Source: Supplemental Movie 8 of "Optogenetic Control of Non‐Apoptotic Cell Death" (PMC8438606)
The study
The authors attach plant light-sensing modules to proteins of the necroptosis and pyroptosis pathways and test, in cultured cells, bacteria and mice, whether light can control the resulting constructs.

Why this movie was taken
It tests one construct, LiPOP2a, in human Jurkat T cells engineered to carry a chimeric antigen receptor. In LiPOP2a the N-terminal part of gasdermin D is fused to LOV2, and the C-terminal part to Zdk and mCherry; LOV2 and Zdk bind in the dark and separate in blue light. Left panel (CTRL): cells with LOV2-P2A-Zdk-mCherry-GSDMD-CT, lacking the N-terminal part. Right panel (LiPOP2a): cells with the full construct. Red is mCherry, marking the C-terminal fusion; grey appears to be a transmitted-light image. Both panels received pulsed external blue light (470 nm, 4 mW/cm2, 5 s on, 30 off, presumably seconds) for 6 h. Time in hours is printed, 0.0 to 6.0; 73 frames, so about 5 min apart if evenly spaced. Scale bar 10 µm.

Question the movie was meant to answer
Do the shape, appearance and red signal of the cells change during blue light, when, and do the two panels differ?

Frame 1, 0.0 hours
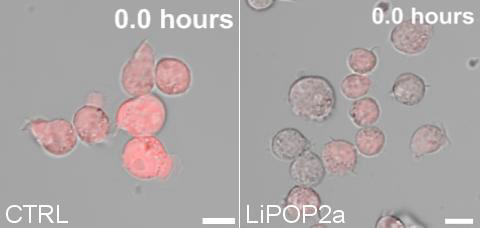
Gasdermin D is the pore-former of pyroptosis. In its native form, the C-terminal domain holds the N-terminal domain inactive until inflammatory caspases cut the linker. The freed N-terminal domains then insert into the plasma membrane and assemble into pores, and ions and water flow in until the cell swells and often ruptures. LiPOP2a replaces the cut with light: LOV2-Zdk binding keeps the inhibitor in place in the dark, and blue light should release it. The control cells carry the inhibitory half without the pore-forming half, so they test whether light, LOV2 or mCherry alone is harmful.

At time zero most labelled cells in both panels still have sharp outlines and retain mCherry through the cell body, as expected of intact membranes. Several control cells are polarised, with tapered or blunt protrusions, which suggests a working cytoskeleton. The LiPOP2a cells are mostly round and vary more: a compact chain holds clear mCherry, while a large granular cell and several others show little. Those may be low expressers or cells already damaged, perhaps by leaky activity; one frame cannot tell. Control cells also start with more signal in places, so each cell is best compared with itself. If pores open, I would expect swelling, loss of internal contrast and, after rupture, mCherry leakage.

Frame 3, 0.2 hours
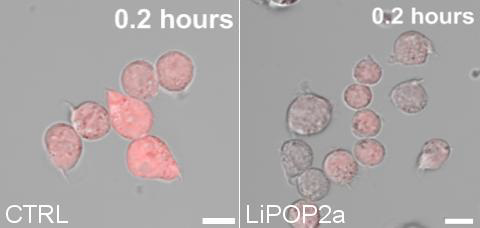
Both populations still behave like living T cells: they turn over their protrusions within minutes, and none shows clear pore-driven lysis. In the control, the central cell goes from round to tapered. The brightest cell, just below it, moves its protrusion from one side to another and back, and ends as a cone. Other cells retract one protrusion and put out another. This is probably actin-driven polarisation and crawling, which needs energy and an intact membrane.

The LiPOP2a cells do the same. The large granular cell ruffles and then smooths, and other pale cells extend and withdraw thin processes. That weakens my earlier suggestion that the pale cells were already damaged; low expression fits better. The chain keeps its mCherry and its size.

LOV2 is known to respond to blue light within seconds, so Zdk has probably been released repeatedly by now. The lag more likely lies downstream, in accumulating enough freed N-terminal domain to build pores, or in membrane repair outpacing the first ones.

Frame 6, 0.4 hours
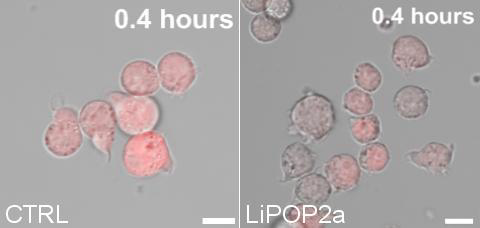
Twenty-odd minutes into the light pulses, both populations are still reshaping themselves reversibly, and I see no sign of lytic pore opening. One upper control cell draws out a long taper and takes it back within about five minutes. Its neighbour to the lower left pushes out a rounded lobe, then narrows it to a cone. Such cycles fit cortical actomyosin contraction pushing cytoplasm into weak spots and pulling it back; the rounded lobes may begin as blebs, so a bulge alone is not evidence of pyroptosis here.

The LiPOP2a cells behave alike: the isolated cell beside the chain rounds up, then stretches processes from both ends, while a pale cell withdraws its protrusions. The chain cells keep their size and mCherry, with one now patchier but intact. If any pores have formed, they are probably too few to overwhelm ion pumping and membrane repair.

The central control cell looks paler at the end, but its outline is intact and it is still protruding, so a focus shift is likelier than leakage.

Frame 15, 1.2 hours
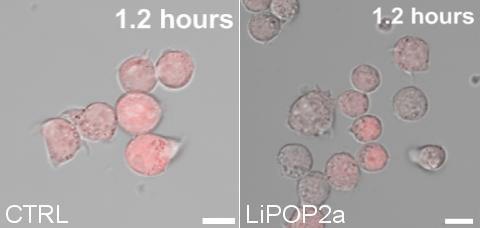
More than an hour into the light pulses, neither population shows lysis, and most LiPOP2a cells still control their shape and volume. The chain cells keep their outlines and size, though they now extend few processes, and their mCherry is diverging: the lower two are about a quarter brighter than at the start, while the topmost has lost about a third. Control signal falls over the same period, so bleaching cannot explain a rise; continued synthesis of the fusion or settling into focus could. Freed N-terminal domain is probably still below the level that overwhelms repair, although small, sublytic pores would be invisible here.

The isolated LiPOP2a cell is the one to watch. It rounds up, spreads again, then contracts into a compact, paler body with a smooth, clear bulge. The earlier recovery argues for blebbing motility or tilting out of focus; if the bulge now swells without retracting, pore-driven water entry becomes likelier.

Control cells keep cycling: one draws out a sharp spike and withdraws it within minutes. In the brightest, granules gather beside the protrusion, perhaps organelles packed into a T cell's rear uropod. The central control cell regains much of its mCherry within ten minutes, then fluctuates, which supports the focus explanation over leakage.

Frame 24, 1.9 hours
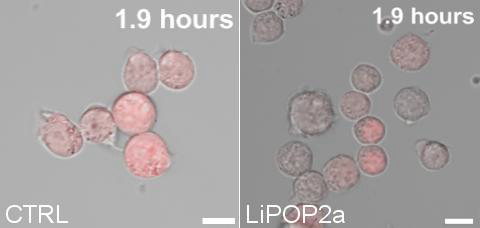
The LiPOP2a cells still keep their membranes sealed well enough to crawl and hold their volume after nearly two hours of light pulses. The isolated cell settles the question I left open: it takes back its clear bulge within about five minutes, then grows and withdraws a thin tail and other processes, so lethal water entry did not cause that bulge. A pale LiPOP2a neighbour and the upper control cell each briefly contract around a bright centre and recover, so this look is not specific to pores; such cells have probably tipped on end.

In the control, granules gather near the base of successive protrusions in the brightest cell and a dimmer neighbour, which strengthens the uropod reading.

The chain cells differ: they stay round and nearly still. The lower two hold their mCherry, concentrated on one side beside a dimmer granular zone, perhaps where organelles exclude the fusion. The upper two fade, the topmost to less than half its starting signal, without swelling or losing their outlines; bleaching contributes, but the control dims less. In macrophages, movement stops when gasdermin D pores open (PMC5682879), so the chain's quiet could be early sublytic stress, but no pore is reported here.

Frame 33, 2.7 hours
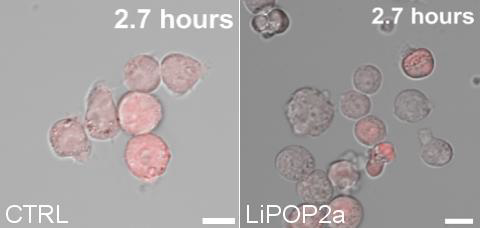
Several LiPOP2a cells now begin to die, and they do so by contracting and fragmenting, not by the swelling and emptying I predicted at the start. The lowest bright chain cell collapses between 2.2 and 2.3 hours, then splits into lobes. A pale cell near the upper edge shrinks at about the same time and later carries large clear blebs. The upper right cell follows at 2.4 hours, and the chain's larger neighbour roughens at 2.5, then contracts beneath pale blebs.

The shrunken bodies hold mCherry more intensely, so most of the fusion is concentrated rather than lost, and gross rupture has not occurred. This looks apoptosis-like. Sublytic pores could leak potassium and admit calcium, driving shrinkage and contraction; in other cells gasdermin D fragments also damage mitochondria. Neither is measured here.

Control cells keep crawling under the same light, which argues against simple phototoxicity, though few cells are sampled. One dying cell is pale and the second bright chain cell survives, so mCherry level alone does not predict timing.

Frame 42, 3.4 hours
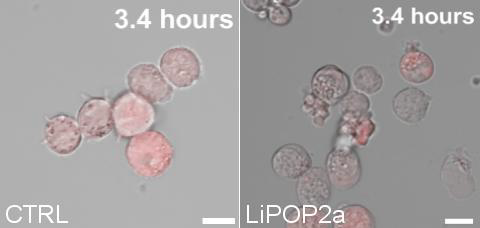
LiPOP2a cells are now moving from contraction into swelling, and at least one has apparently lysed. The isolated cell shows the full sequence: it shrinks and blebs at 2.9-3.0 hours, rounds out smoothly by 3.2, then becomes a pale, ballooned ghost with a few residual granules by 3.3. So the swelling I predicted does occur, but as a second phase; my last note saw only the first. The chain's larger neighbour also reinflates after blebbing, and the upper right cell enlarges slightly as its mCherry becomes paler and patchy.

Death also reaches new cells. The large granular cell is smooth at 3.0 hours, covered in blebs at 3.1, and by 3.3 has contracted into a compact body with its blebs gathered in an attached cluster. The second bright chain cell collapses and fragments at 3.2-3.3.

Pores may first dysregulate ions and the cortex, then admit water once pumping and repair fail. Apoptosis followed by secondary necrosis could look similar. In macrophages, pyroptotic cells swell for roughly a quarter of an hour before rupture, and blebs accompany the rupture (PMC6294780), so blebbing this long before lysis is not the usual pattern. Some pale LiPOP2a cells stay intact, and all control cells keep protruding and recovering.

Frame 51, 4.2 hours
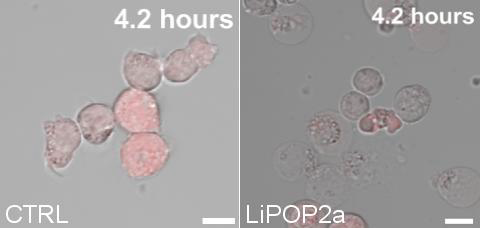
Lysis now dominates in the LiPOP2a cells, and it is abrupt. The chain's larger neighbour, swollen after its earlier contraction, has a firm outline at 3.5 hours and is a pale ghost by 3.6. The upper right cell takes the same route: from about 11 µm across when shrunken it swells to about 14 µm by 3.6, then between 3.7 and 3.8 loses its outline and over half its mCherry at once, before leaving the field. The pale upper-edge cell, contracted since 2.3 hours, balloons into a clear envelope at 3.9-4.0.

Two low-mCherry neighbours stay round and granular until 3.9, enlarging slightly, then both become faint envelopes around clumped granules by 4.0. Neither contracts first, so shrinkage is common but not obligatory. The cytoplasm has probably escaped within minutes once swelling outran repair; in other cells, NINJ1 drives this final rupture after gasdermin pores form. The isolated ghost keeps its rounded envelope, so lysis need not shred the membrane at once.

The two collapsed chain cells part at 3.6: one drifts out of the field, the other stays lobed, and both still hold mCherry. A granule-filled ghost drifts in at 3.9, so it is not a new lysis. Three pale cells remain intact. Control cells keep their mCherry and extend and retract long processes, making light alone an unlikely cause.

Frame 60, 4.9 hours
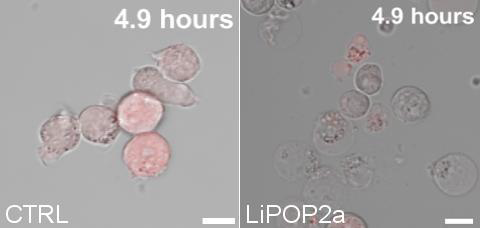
The collapsed LiPOP2a chain cell that stayed behind now lyses. It reinflates into a sphere still holding mCherry at 4.3 hours, balloons and pales at 4.4, and is a faint envelope around granules by 4.5. Water has probably entered faster than the membrane could be repaired, and the soluble fusion has escaped. The mCherry left in the granules is perhaps aggregated or trapped in organelles; pyroptotic macrophages likewise release soluble proteins but retain organelles (PMC10611922). This repeats the contraction-then-swelling route, but here the envelope draws in to a small halo around the granules by 4.7, whereas the isolated ghost stays wide. The balloon probably leaks its remaining solutes and slackens.

The mCherry-rich fragment that reaches the survivors is a dead cell drifting in, not a survivor gaining signal.

Three pale LiPOP2a cells keep firm outlines, and the uppermost still changes shape, perhaps because low expression or better repair protects them. The third, beside the touching pair, is no longer steady: it widens slowly from about 13 to 15 µm and turns coarsely granular, so it may already be taking in water. Control cells retain mCherry and keep protruding; one shows a bright centre at 4.5, then recovers and elongates.

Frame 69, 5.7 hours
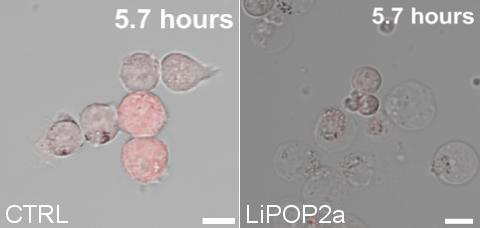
Two of the three surviving LiPOP2a cells now fail within about ten minutes of each other, by different routes. The granular cell, already slowly swollen to about 15 µm, still has a firm outline at 5.2 hours, is pale by 5.3 and a ghost by 5.4, without contracting first. Its envelope keeps widening, to about 20 µm by 5.7, so most of the enlargement follows the loss of contrast. The membrane is therefore probably leaky rather than torn open: trapped macromolecules may still draw in water, although a slack envelope could also flatten.

The lower of the touching pair instead collapses at 5.3 and draws up into a compact body with lobes that stay in contact. Its partner rounds up but stays intact and keeps faint mCherry, so contact alone does not pass on death. Pore number, calcium entry or repair capacity may decide the route; none is measured.

Control cells retain mCherry and still protrude: one rounds from an elongated shape, and its neighbour draws out a fresh taper.

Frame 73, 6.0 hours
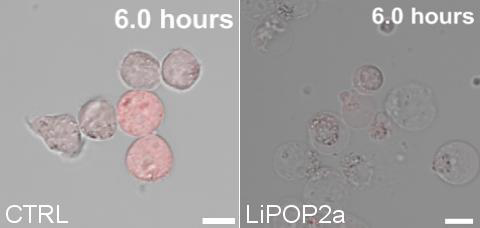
The collapsed LiPOP2a cell of the touching pair now reinflates and lyses, the sixth clear case of contraction followed by swelling. Its lobes open into one smooth dumbbell at 5.8 hours, so they were joined blebs of a single cell. By 5.9 it is a pale ghost. Diffuse mCherry persists faintly in the rounded envelope at 6.0, so water entry has probably diluted the fusion faster than it leaked out. A cell at the upper edge also loses its firm outline at 5.8, probably by lysis, though the field cuts it off.

The pair's partner alone keeps a firm outline, but in the last ten minutes it draws in from about 11 to 9 µm and a pale crescent, faintly mCherry-labelled, appears along one side. It may be starting to contract and bleb, unless the crescent belongs to the ghost beside it.

All six control cells keep mCherry and motility; one withdraws its taper and rounds up. The difference supports death from light-released gasdermin D N-terminal domain, but without LiPOP2a cells kept dark, leaky activity is not excluded, and pores were not measured.

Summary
Native gasdermin D kills only after its inhibitory C-terminal half releases the pore-forming N-terminal half. LiPOP2a is meant to make that release happen in blue light. For about two hours, cells in both panels crawled, protruded and recovered, though the LiPOP2a chain stayed nearly still, so any early pores were probably tolerated by pumping and repair. From about 2.3 hours LiPOP2a cells began to die, one by one. Most first contracted and blebbed, their mCherry concentrated in the shrunken body; six clear cases then swelled and lysed (ghosts at about 3.3, 3.6, 3.8, 4.0, 4.4 and 5.9 hours). Three others lysed without contracting: two neighbours at 3.9-4.0, and one cell that widened slowly before paling at 5.3. The final loss of outline usually took about five minutes. Most lysed cells became pale envelopes around granules, as expected when water enters and soluble contents escape. By 6.0 hours only one chain cell clearly kept a firm outline, and it was perhaps starting to contract. All six control cells stayed intact and kept changing shape under the same light, though their mCherry fell by about half, probably by bleaching.

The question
Yes, and the panels differ clearly. LiPOP2a cells keep their form at 0.0 and 1.2 hours, several are contracting or blebbing at 2.7, many are ghosts at 4.9 and nearly all at 6.0. Their mCherry first concentrates in shrinking cells, then dilutes or leaves, with remnants in granules. Control cells show only reversible shape changes and gradual dimming, so dimming alone does not show leakage. The movie answers the descriptive question clearly, but the cause only partly: few cells are shown, no LiPOP2a cells are kept dark, and neither pores nor released N-terminal domain are measured. Leaky activity is not excluded.

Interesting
1. Contraction before swelling. Six cells show it, and the companion movie of T cells with LiPOP2b also has cells that shrink and bleb before ballooning. In macrophages, swelling precedes rupture and blebs come with it (PMC6294780). Early ion imbalance or mitochondrial damage could trigger an apoptosis-like phase here. I am confident of the sequence, unsure of the cause. Image calcium, caspase-3 activity and a membrane-impermeant dye together, with and without caspase inhibition.

2. mCherry diverges within the chain before death. By 1.2 hours the lower two cells are about a quarter brighter and the topmost has lost about a third; the second fades later. The bright two collapse first (2.3 and 3.2 hours), the second at 5.3, and the topmost outlasts them all. Bleaching cannot raise signal, so continued synthesis of the construct could hasten death, but focus could contribute, and four cells are few. Quantify total mCherry per cell in three dimensions against death time, and block synthesis during illumination.

3. Ghost envelopes behave differently: one widens from about 15 to 20 µm after its outline fades, one stays wide, and one draws in around its granules. Membranes may leak without tearing, with trapped macromolecules drawing in water; flattening is an alternative. Pyroptotic macrophages release soluble proteins yet retain organelles (PMC10611922), as the leftover granules suggest. My confidence is moderate. Measure volume in three dimensions, test entry of dextrans of graded size, and delete NINJ1, which drives rupture in other cells.

